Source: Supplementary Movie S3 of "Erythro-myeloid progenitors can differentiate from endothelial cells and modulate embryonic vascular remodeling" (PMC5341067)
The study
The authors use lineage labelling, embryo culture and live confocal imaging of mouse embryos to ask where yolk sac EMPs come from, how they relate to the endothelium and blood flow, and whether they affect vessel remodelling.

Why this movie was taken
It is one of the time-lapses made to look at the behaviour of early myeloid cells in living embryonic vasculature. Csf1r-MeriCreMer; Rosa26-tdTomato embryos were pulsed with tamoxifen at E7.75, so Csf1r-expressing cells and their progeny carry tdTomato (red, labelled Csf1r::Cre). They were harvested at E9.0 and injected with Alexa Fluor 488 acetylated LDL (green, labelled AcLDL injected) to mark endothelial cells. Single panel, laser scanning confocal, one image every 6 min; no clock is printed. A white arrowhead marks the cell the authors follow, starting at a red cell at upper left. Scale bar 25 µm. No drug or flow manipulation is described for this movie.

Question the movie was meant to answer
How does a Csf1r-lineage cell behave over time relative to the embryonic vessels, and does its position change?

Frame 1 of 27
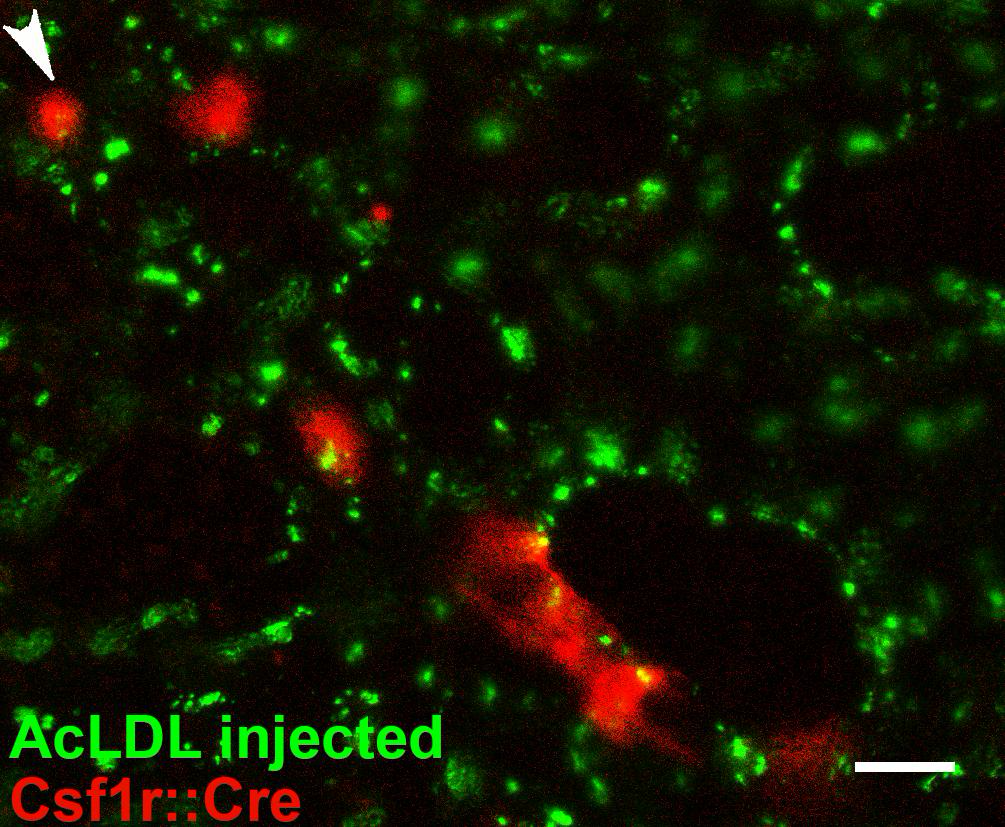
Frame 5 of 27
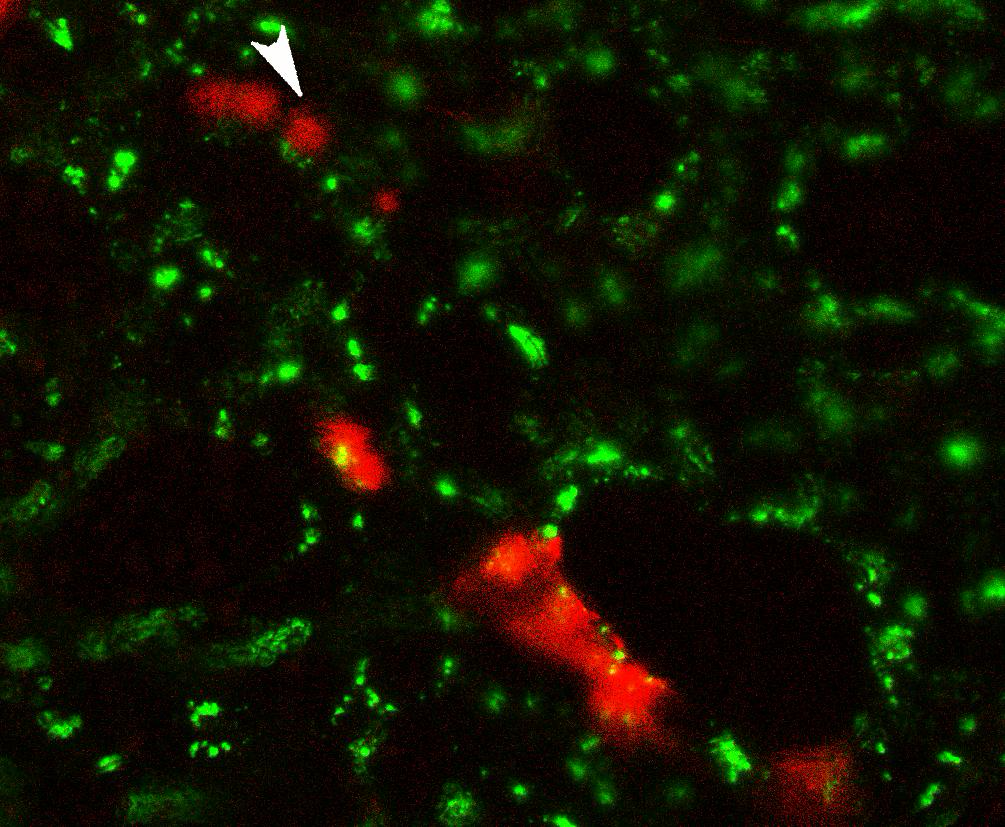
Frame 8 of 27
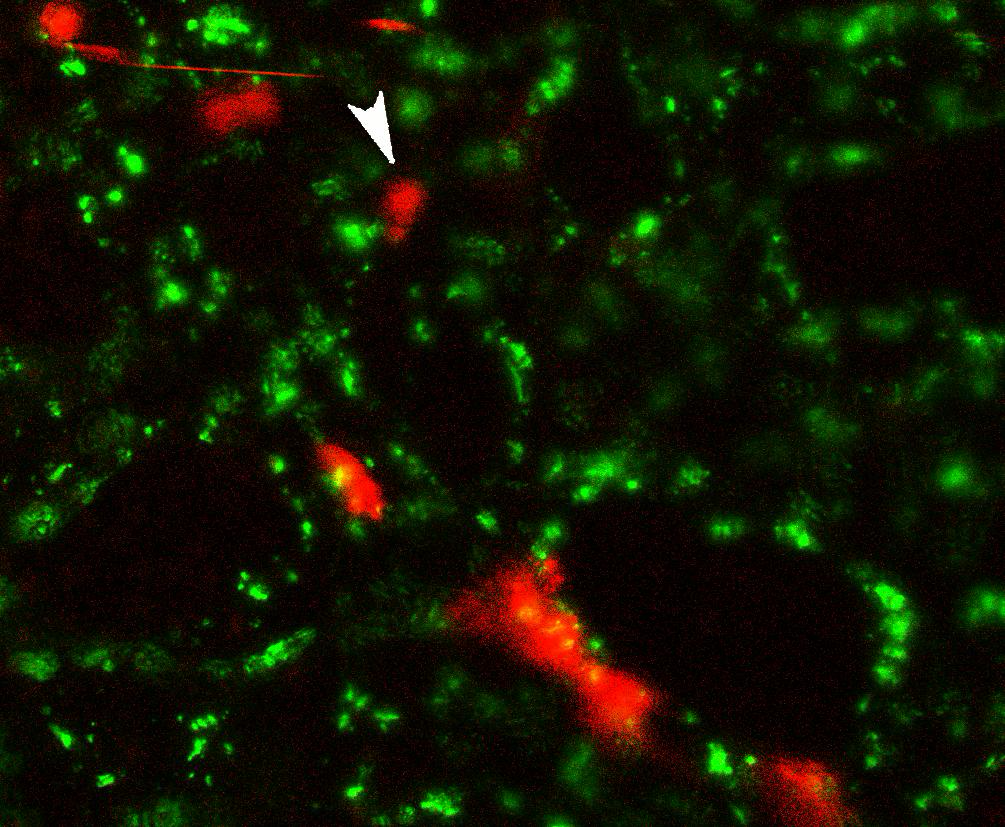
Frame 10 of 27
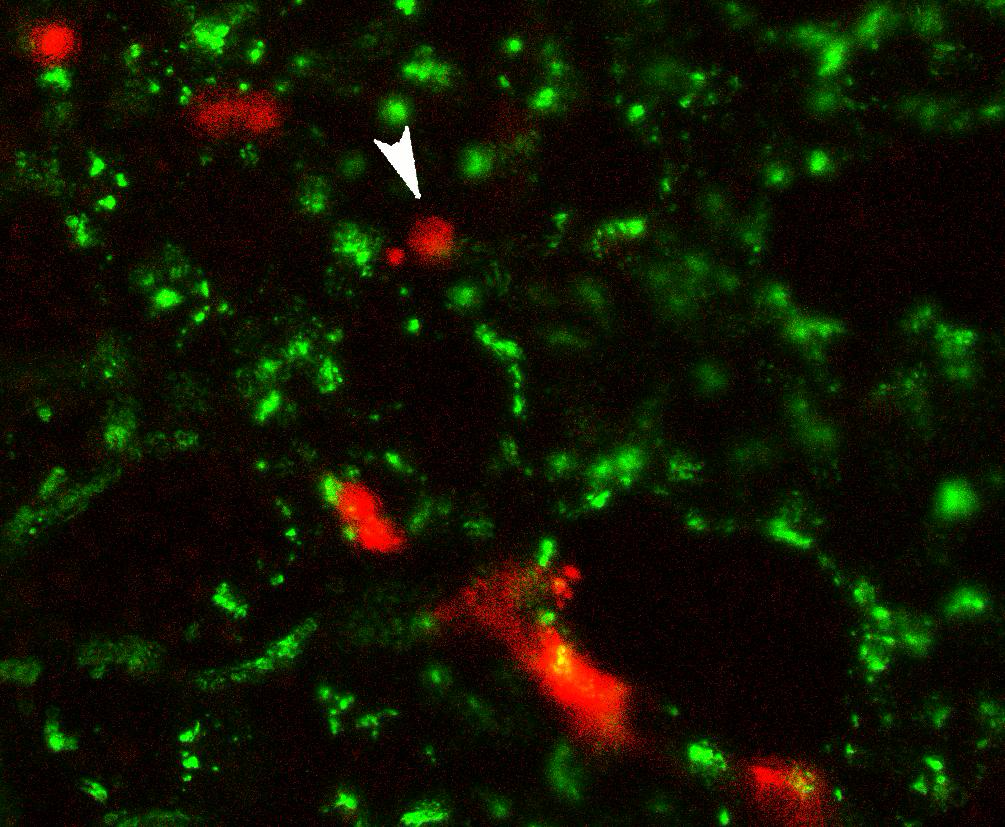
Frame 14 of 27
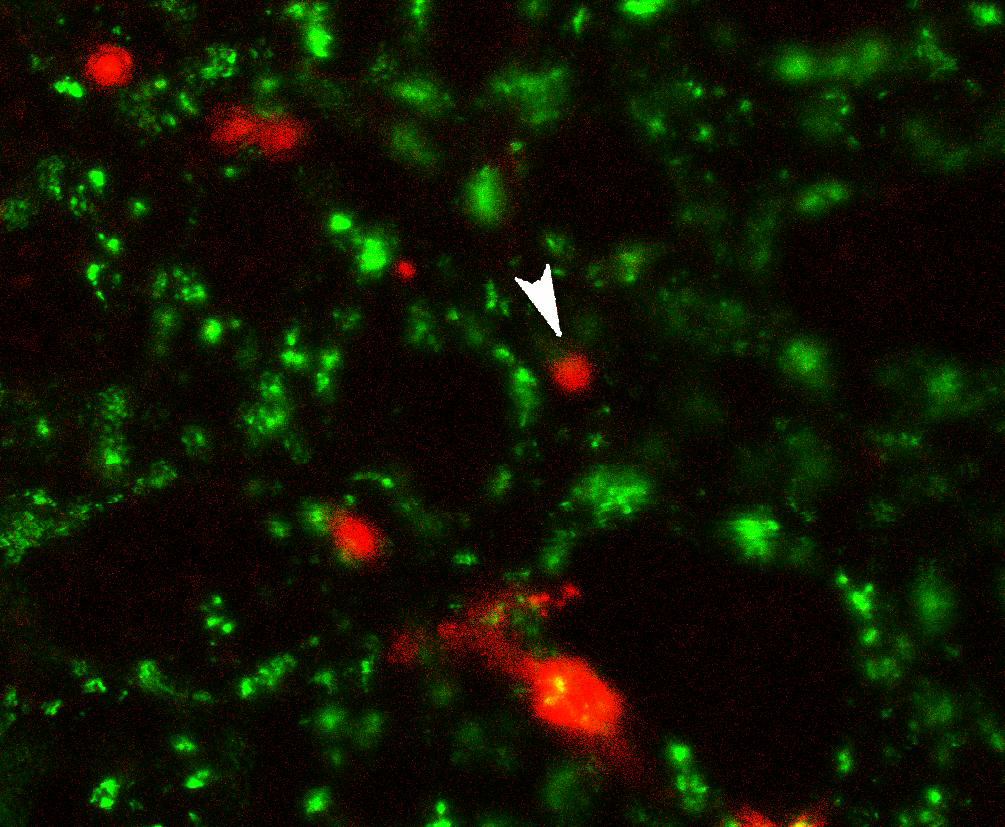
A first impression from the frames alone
The neighbour lengthens before a round cell appears at its end: possible budding, division or identity swap instead of a 45 µm jump. Frames show the neighbour stretching from a compact shape to about 25 µm long in frames 1-4. In frame 5 it is shorter, and a round tdTomato cell sits just off its far end. The original arrowhead cell was still on the other side in frame 4. The new cell is dimmer than the original, closer to the neighbour's own dimmed signal. Inference: the neighbour may have been two apposed cells, or may have divided, and released one, while the original arrowhead cell left the plane. Either would remove the largest step from the track and make frames 5-25 the history of a different cell. The authors' reading, passage along the neighbour, is equally possible, and a focus shift could cause the dimming.

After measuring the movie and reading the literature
Tracked blood cell probably came from its neighbour
In one movie said to show a single early blood cell moving along a mouse embryo vessel, the followed cell probably changes once, between frames 4 and 5: one of three lobes of a neighbour disappears, a new cell appears 9 µm from it, and the neighbour loses about as much red signal as the new cell contains.

What is missing comes first: there are no z-planes, no nuclear label and no image between frames 4 and 5, and the original arrowhead cell is not seen leaving. This concerns one event in one movie.

Movie S3 is presented as one Csf1r-lineage cell moving within vessels. The longest step in its track, 43.5 µm, falls between frames 4 and 5; the others are at most 18.9 µm. It puts the arrowhead on the far side of a larger red neighbour.

The first reader's observation holds. The neighbour stretches from about 15 to 23.5 µm over frames 1-4, then is shorter, with a round cell off its far end. Fitted with discs of one fixed size, it needs three bodies in 4 of 4 frames before the jump and two in 13 of 13 afterwards. The two survivors stay within 1.3 µm; the new cell lies 9 µm from where the third was.

The red signal agrees at the event. The neighbour drops from 583±16 to 387, and the new cell holds 205, total 592; the joint signal is within about 2.5% of before under 9 of 9 settings. The original arrowhead cell held 346±16; the tracked cell later holds 204±21 and never regains the first level. None of 4 other bodies dimmed by more than 3%.

Against this, the neighbour keeps dimming in frames 6-7, by more than the new cell contains, before settling at 402. Focus therefore alters its signal. With floating disc size the number of lobes is less certain later.

I read this as release of the end body of a small chain and a swap of identity under the arrowhead, about 75-78%. Simple separation fits better than fresh division because three bodies are fitted from frame 1, but division earlier, or budding, cannot be excluded. The authors' link remains possible at 12-14%: a short ride in flow could cover 43 µm (published speeds).

Elsewhere, the S1 doublet clearly separates, as the paper itself reports. In S2 the tracked cell starts beside other red bodies but is too dim to count. In S3 another two-body cell loses 35% of its signal at frames 13-14, but no matching released cell was found.

So the biology is a known kind; what is left as new is the re-reading of one track. Patrolling is tracked in Movie S2, which this does not touch, and the cell seen from frame 5 does move slowly. Raw z-stacks, if any exist, or imaging every few seconds with a nuclear marker would settle it.

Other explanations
1. Authors' reading, A passes N (about 12-14%). For: 43.5 µm in 6 min is easy if briefly carried by flow, and streaks show flow. Against: N must lose its third body and A must lose 38% of signal in the same interval, with A never regaining it, and the sum matching by chance. A second round cell (S) came alongside N in frames 21-26 and was still bright when separable again (300 in frame 26): 1 cell, so weak.
2. Focus shift or tilt alone (about 5%). For: debris peak fell 191 to 140 with a wider spot in frame 5; N clearly drifts in frames 6-7. Against: 0 of 4 other bodies dimmed; similar debris blur in frame 2 left N unchanged and A at -8%; the surviving lobes kept brightness (125, 184 to 138, 182). It also does not by itself supply the new cell.
3. An unrelated cell arrives beside N while N's third lobe leaves the plane (about 3%). The match in signal would be coincidence.
4. Within a swap, original A may be cell S, entering at the upper-left corner in frame 5, 38.9 µm away. S 300±12 is nearer to A (346±16) than A' is, but S may simply drift in from outside. Cannot tell; about 15% given a swap.
5. Splice or repeated frame: not seen; green tissue registers with a 2 µm shift.

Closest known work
PMC5341067 (opened, source): nearest. In S1 a doublet separates and one member leaves. Same: lineage label, two touching bodies, one released. Differs: separation is gradual over many frames, the cell is not called a patroller, and S3 is read as one moving cell. Left as new: only the re-reading of S3, one event.
PMC5758709 (opened): spherical CX3CR1+ pre-macrophages enter yolk sac vessels, travel at about 210 µm/s or roll at 25 µm/s, sometimes re-adhere; Csf1r-lineage clusters of about 20 cells in yolk sac (pulse E8.5, seen E12.5). Same: clusters, entry, speeds that make a 6-min link ambiguous. Differs: in the passages read, no release of one cell from a small chain measured and nothing on S3.
PMC2858025 (abstract only): manual tracking can miscalculate migration rates by up to 410%. General point.

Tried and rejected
Field-wide dimming at frame 5: rejected, 0 of 4 other bodies. Tissue jump: rejected, drift 2 µm. First reader's cue that A' is as dim as N: weak alone because brightness depends on focus. Axis profile of the lost end: frame-5 extent contaminated by A', so lobe fits used. Floating disc size: lobe number ambiguous later; fixed size on 17 frames separates before from after cleanly. Second loss in S3, mid cell frames 13-14: fits two bodies in 7 of 7 fitted frames before and mainly one in 4 of 4 after (signal 532 to 345), but no cell of matching signal appears in frame 14 (a round cell in frame 15 holds 291, too much for the 187 lost), so it supports loss of a body, not conservation; focus not excluded. Signal conservation in S1: values range 115-448 before separation, so it is not a usable control. Matching A to cell S: undecidable, S is cut by the edge in frames 5-6.

